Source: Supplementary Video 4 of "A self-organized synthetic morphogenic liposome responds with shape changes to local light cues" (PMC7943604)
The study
The authors build cell-free, cell-sized liposomes that enclose a microtubule aster (pig brain tubulin, centrosomes purified from human KE-37 cells) and a light-switchable signalling system. Blue light (488 nm) lets a membrane-bound anchor (C2-iLID) bind the kinase SspB-AuroraB. The kinase phosphorylates stathmin, a protein that sequesters free tubulin when unphosphorylated; a phosphatase in the lumen reverses this. ATP and GTP are supplied.

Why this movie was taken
It tests the full system in a liposome osmotically deflated so that its membrane is deformable; a companion movie uses a rigid membrane. Single-panel confocal time-lapse: Alexa647-tubulin in inverted green (darker means more tubulin), overlaid with Alexa488-SspB-AuroraB translocation in blue/cyan, corrected for the lumen signal. Printed clock from -100 s to 230 s, 40 frames; global 488 nm irradiation starts at 0 s. Scale bar probably 10 µm, as in the matching figure.

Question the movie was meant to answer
Does switching on the kinase by light over the whole liposome affect the microtubule aster, the centrosome position or the liposome shape, and where does the kinase signal go over time?

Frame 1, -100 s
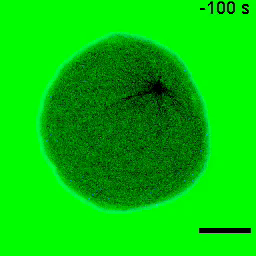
The liposome is holding a modest microtubule aster in the dark, with most of its tubulin apparently still soluble. The centrosome nucleates microtubules, which grow by adding GTP-tubulin at their outer ends, while unphosphorylated stathmin ties up free dimers and so restrains growth. Blue light should make C2-iLID on the membrane capture SspB-AuroraB. Concentrated kinase can then activate itself by phosphorylation, as Aurora B is known to do (PMC3912212), and phosphorylate stathmin so that it releases tubulin. Luminal phosphatase opposes this, so active stathmin phosphorylation should be highest near the membrane. The experiment asks whether that release makes the aster grow enough to move its centrosome or push out this soft membrane.

At 100 s before irradiation, tubulin fills the lumen diffusely, and the aster is a dense core with uneven rays. The longest, probably a bundle, reaches about 10 µm into the interior, if the bar is 10 µm. The centrosome sits off-centre, about 7 µm from the nearest membrane of a liposome about 33 to 35 µm across. The outline is gently irregular, as expected of a deflated membrane, but no microtubule-filled protrusion is present. AuroraB signal along the rim is faint and absent at the centrosome; it may be weak dark-state binding or a display residue.

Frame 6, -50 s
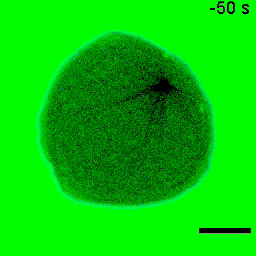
The system is still in its dark baseline, with a dynamic aster inside a fluctuating membrane. Rays up to about 13 µm long (taking the bar as 10 µm) appear toward the interior and fade between 10 s samples. Purified brain microtubules grow by no more than a few micrometres per minute and shrink at about 16 µm per minute (PMC6687165), so those sudden changes are probably existing microtubules swinging through the confocal plane as the aster turns. Dynamic instability may contribute slow growth and partial shrinkage. Stathmin limits growth here but does not prevent long microtubules.

The centrosome stays off-centre, and its shift of roughly 1 µm accompanies movement of the nearby membrane, so it need not reflect microtubule pushing. The membrane flattens, bulges and dents even where no rays are visible, as expected from thermal undulations of a slack bilayer. A rounded corner begins to form on the side opposite the centrosome from about -70 s. AuroraB remains faint at the rim. Any light response must exceed this baseline motion.

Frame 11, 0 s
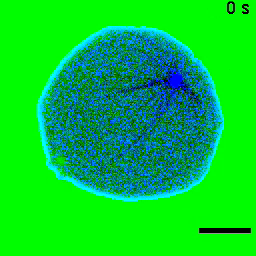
Blue light has just begun converting membrane C2-iLID into its SspB-binding form, and SspB-AuroraB probably starts binding at the membrane. AuroraB signal is now strong around the whole rim, weaker and speckled in the lumen, and intense at the centrosome. The jump cannot all be recruitment, because 488 nm light probably also first excites the Alexa488 label here; the earlier faint rim was therefore poor evidence for dark-state binding. Centrosomal signal need not depend on the light switch: the kinase may already bind the dense microtubules, as Aurora B complexes can through INCENP (PMC3912212), although bleed-through is possible.

The aster already held long microtubules in the dark: a fine ray extends from about -30 s toward the far side and reaches about 20 µm at 0 s, before tubulin release could have acted. It points toward the opposite membrane, where a distinct corner has stood since about -40 s beside a small tubulin-free body, probably an internal vesicle. That corner has already slid several micrometres along the periphery in the dark, so light did not start it. The centrosome drifts about 2.5 µm toward its nearby membrane, which bulges outward with it. This too began in the dark, so it probably reflects soft-liposome fluctuations, perhaps aided by microtubule pushing.

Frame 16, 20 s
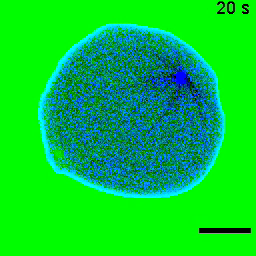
Blue light has had 20 s to bring kinase to the membrane, but the aster shows no clear growth yet. Rim AuroraB stays strong all the way round without an obvious further rise, so recruitment was either nearly complete within seconds or is hidden by display saturation. Stathmin must still be phosphorylated and release tubulin, and microtubules growing a few micrometres per minute would add only about 1 µm in this time.

A ray about 24 µm long crosses the lumen at 4 s and ends roughly 5 µm from the opposite corner; another of about 18 µm points to a different part of the membrane at 12 s. Each fades between 4 s samples, too fast for growth or shrinkage, so they are probably existing microtubules or bundles passing through the focal plane. The corner persists, moving only about 2 µm, with the tubulin-free body still tucked inside it; a microtubule from the aster could be touching it out of plane.

The centrosome moves about 1 µm closer to its nearby membrane, where a shallow shoulder builds from about 12 s. A ray beside it curves along the membrane, which suggests microtubules are deflected there and may be pushing, but both shifts remain within dark-state fluctuations.

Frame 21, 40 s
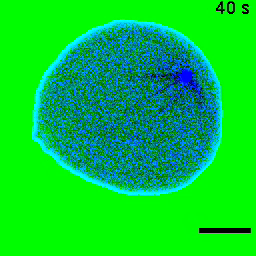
The soft liposome now sharpens its corner opposite the centrosome and moves it about 7 µm along the periphery between 20 and 40 s. The corner carries the small tubulin-free body with it and continues a slide that began in the dark. Its membrane radius is only about 4 µm, tighter than the gentle undulations elsewhere. No continuous ray reaches it in this interval, although a detached stretch of filament crosses the lumen on that side at 32 s. A bundle mostly outside the focal plane could therefore be pushing there; slack-membrane dynamics or local attachment remain possible.

Aster growth is still not convincing: interior rays reach roughly 10 to 12 µm (if the bar is 10 µm), shorter than those seen at 0 to 12 s. Any tubulin released so far would have added only a micrometre or two. AuroraB stays strong at the rim and centrosome without an obvious further rise. Along the rays, including the short curved bundle beside the nearby membrane, it is not clearly above the speckled lumen.

The centrosome moves outward by another 1 µm or so, but its gap to the nearest membrane barely changes as the earlier shoulder rounds out, so that shoulder was not the start of a lasting protrusion.

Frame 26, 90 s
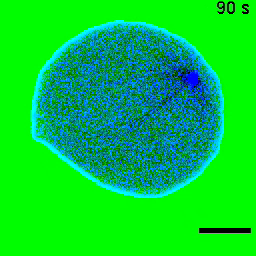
The aster keeps shifting and reorienting after 90 s of light but still shows no net growth. Its membrane-side bundle is dense at 50 to 60 s and then thins. A straight ray of roughly 17 to 20 µm crosses the lumen at 60 s, and by 90 s a fine ray of roughly 15 µm points into the lumen in another direction; both are no longer than rays already present at 0 s. Released tubulin could have added only a few micrometres, and luminal phosphatase may be slowing stathmin phosphorylation away from the membrane.

AuroraB stays strong at the rim and centrosome, with no sign that it spreads progressively along the rays.

The centrosome moves about 1.5 µm outward, and the membrane beside it flattens rather than bulging, narrowing the gap to about 4 µm. That argues against microtubules pushing this patch outward. The opposite corner shuttles a few micrometres back and forth and by 90 s is back where it was at 40 s, sharper than before, at a membrane radius of about 3 µm. A feature that stays this sharp while it moves fits a local force better than passing undulation, although no ray is seen reaching it in this interval.

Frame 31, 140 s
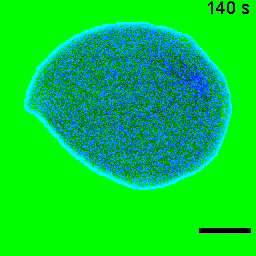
The soft liposome is lengthening along an axis running roughly from the centrosome side to the opposite corner, from about 38 to 40 µm, while narrowing from about 33 to 32 µm. At the same time the corner sharpens and slides about 6 µm along the periphery, so it is not a fixed attachment. At 130 s a long curved filament, probably a microtubule bundle, comes into view from near the centrosome and crosses almost the whole lumen. It can be followed for at least 22 µm and ends roughly 8 µm short of the tip; its inner half is still faintly visible at 140 s. A bowed filament of that length suggests compression between the centrosome and the far membrane, so a bundle slipping in and out of this plane is a plausible force behind the point, although contact with the tip is not seen.

The centrosome shifts about 1.5 µm outward as its side of the membrane bulges, leaving their gap between 4 and 5 µm. A ray of about 12 µm is visible at 110 s; from 120 s the aster core and the centrosomal AuroraB signal blur and fade together, while rim AuroraB stays strong. The centrosome is probably leaving the focal plane, although some aster disassembly cannot be excluded. Stathmin-driven growth therefore cannot be judged from this plane alone.

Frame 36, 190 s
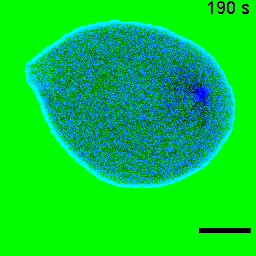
The aster is still present after more than three minutes of light. Its core and the AuroraB signal there almost vanish together at 170 s, then return compact and intense within 20 s. Rebuilding that fast is unlikely, so movement out of and back into focus explains the fading, and the disassembly left open at 140 s now looks unlikely. AuroraB remaining strong at the rim suggests that the anchored pool persists. Clear in-plane rays reach only about 6 µm at 190 s, so tubulin release has produced no visible net growth in this plane.

The soft liposome keeps its pointed shape, now near 42 by 32 µm, while its tip slides another 8 µm or so along the periphery, blunting and resharpening. The centrosome moves about 2 µm in the same rotational sense, staying roughly opposite. They may be linked by microtubules outside this plane, like the filament that crossed the lumen at 130 s, or the whole liposome may be turning; no ray visibly reaches the tip in this interval. A dent elsewhere at 170 s disappears by 180 s, showing that the membrane remains slack.

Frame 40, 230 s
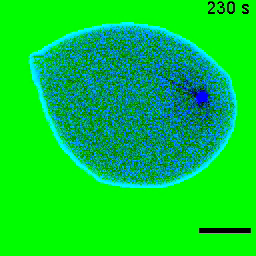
The soft liposome keeps its pointed, polar form, about 42 by 32 µm, with the centrosome still roughly opposite the tip. The tip slides another 2 to 3 µm the same way, narrowing from a blunt cap to a small nipple with concave flanks at 210 s and then to a point. A slack bilayer alone should round such a point off, so a local force is more likely. In the study's companion movie of a deflated liposome containing an aster, microtubule bundles reach across the lumen into a similar point; an out-of-plane bundle is therefore the best candidate here too. An external tether remains possible, because no continuous ray reaches the tip in this interval.

The centrosome shifts by less than 1 µm and now lies about 6 µm from its nearest membrane. Its AuroraB signal is strong from 200 s, probably because it is in better focus, although added kinase binding cannot be excluded. A ray clear for about 9 µm at 230 s, perhaps continuing faintly to 15 µm, points to the tip's side of the liposome but stays within the range seen before signalling could act. Thus the kinase persists at membrane and centrosome under light and the liposome has become pointed, but this plane shows neither sustained aster growth nor proof that signalling caused the shape change.

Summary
This liposome encloses a centrosome that nucleates microtubules while unphosphorylated stathmin withholds free tubulin. Light is designed to concentrate AuroraB on the membrane, so that it phosphorylates stathmin and releases tubulin, against a luminal phosphatase. In the dark (-100 to 0 s), the aster already varied, the slack membrane fluctuated, and a corner formed opposite the centrosome and began sliding from about -40 s. At 0 s, visible rays reached about 20 µm (taking the bar as 10 µm), and AuroraB signal appeared all round the membrane and at the centrosome, then persisted without an obvious further rise. A ray of about 24 µm at 4 s came too quickly for growth; later rays came and went without sustained lengthening. The corner sharpened and became a migrating point while the liposome elongated from about 36 by 34 µm at 0 s to 42 by 32 µm at 230 s. A curved filament crossed most of the lumen toward that side at 130 s. The aster core faded from 120 s, nearly vanished at 170 s and was compact again by 190 s, a focus effect. The centrosome stayed eccentric, roughly opposite the point.

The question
The movie answers partly. AuroraB is on the whole membrane and at the centrosome from 0 s and remains there to 230 s; along the rays it is not clearly above the lumen. Recruitment kinetics are unresolved, because Alexa488 excitation and saturation may hide them. The liposome clearly changes from rounded to pointed, and its elongation follows light onset, but the corner itself predates light. Other authors describe this system as giving light-induced membrane deformation through stathmin-dependent microtubule growth (PMC12078856); without a dark or kinase-dead control, this movie alone does not show it. The aster shows no sustained growth in this plane: tubulin around the centrosome does not rise while it is in focus. Lumen tubulin signal falls steadily, but by a similar amount per frame before and after light, which fits bleaching better than uptake. The centrosome moves, but stays about 4 to 7 µm from its nearest membrane and was already drifting in the dark, so active repositioning is not demonstrated. Stathmin phosphorylation and tubulin release are not measured.

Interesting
First, the point grows from a corner already present in the dark. From -40 s a small tubulin-free body, probably an internal vesicle, sits beside it, and remains near it to about 60 s. A fold, the vesicle or an early bundle contact could seed the site. Confidence is high that the corner predates light, low for its cause; volumetric imaging with a membrane dye would test this.

Second, from -40 to 230 s the point travels around the periphery through roughly 75°, against about 40° for the centrosome, in the same sense. That argues against simple rigid rotation and favours a force sliding along fluid membrane. The 24 µm ray ending near the corner at 4 s and the bowed filament at 130 s make a bundle, mostly out of plane, the likeliest source; a companion deflated liposome shows bundles entering a similar point. I am fairly sure of the difference, moderately of the bundle. Fast 3D tubulin imaging, then nocodazole or bundle ablation, would test it.

Third, AuroraB signal marks the centrosome as soon as it is measured well, here and in companion liposomes. Kinase bound to dense microtubules could phosphorylate stathmin there too, blurring the membrane-centred gradient. Confidence is high for the signal, low for binding; single-label controls, iLID-binding mutants and a stathmin phosphorylation sensor would separate these possibilities.

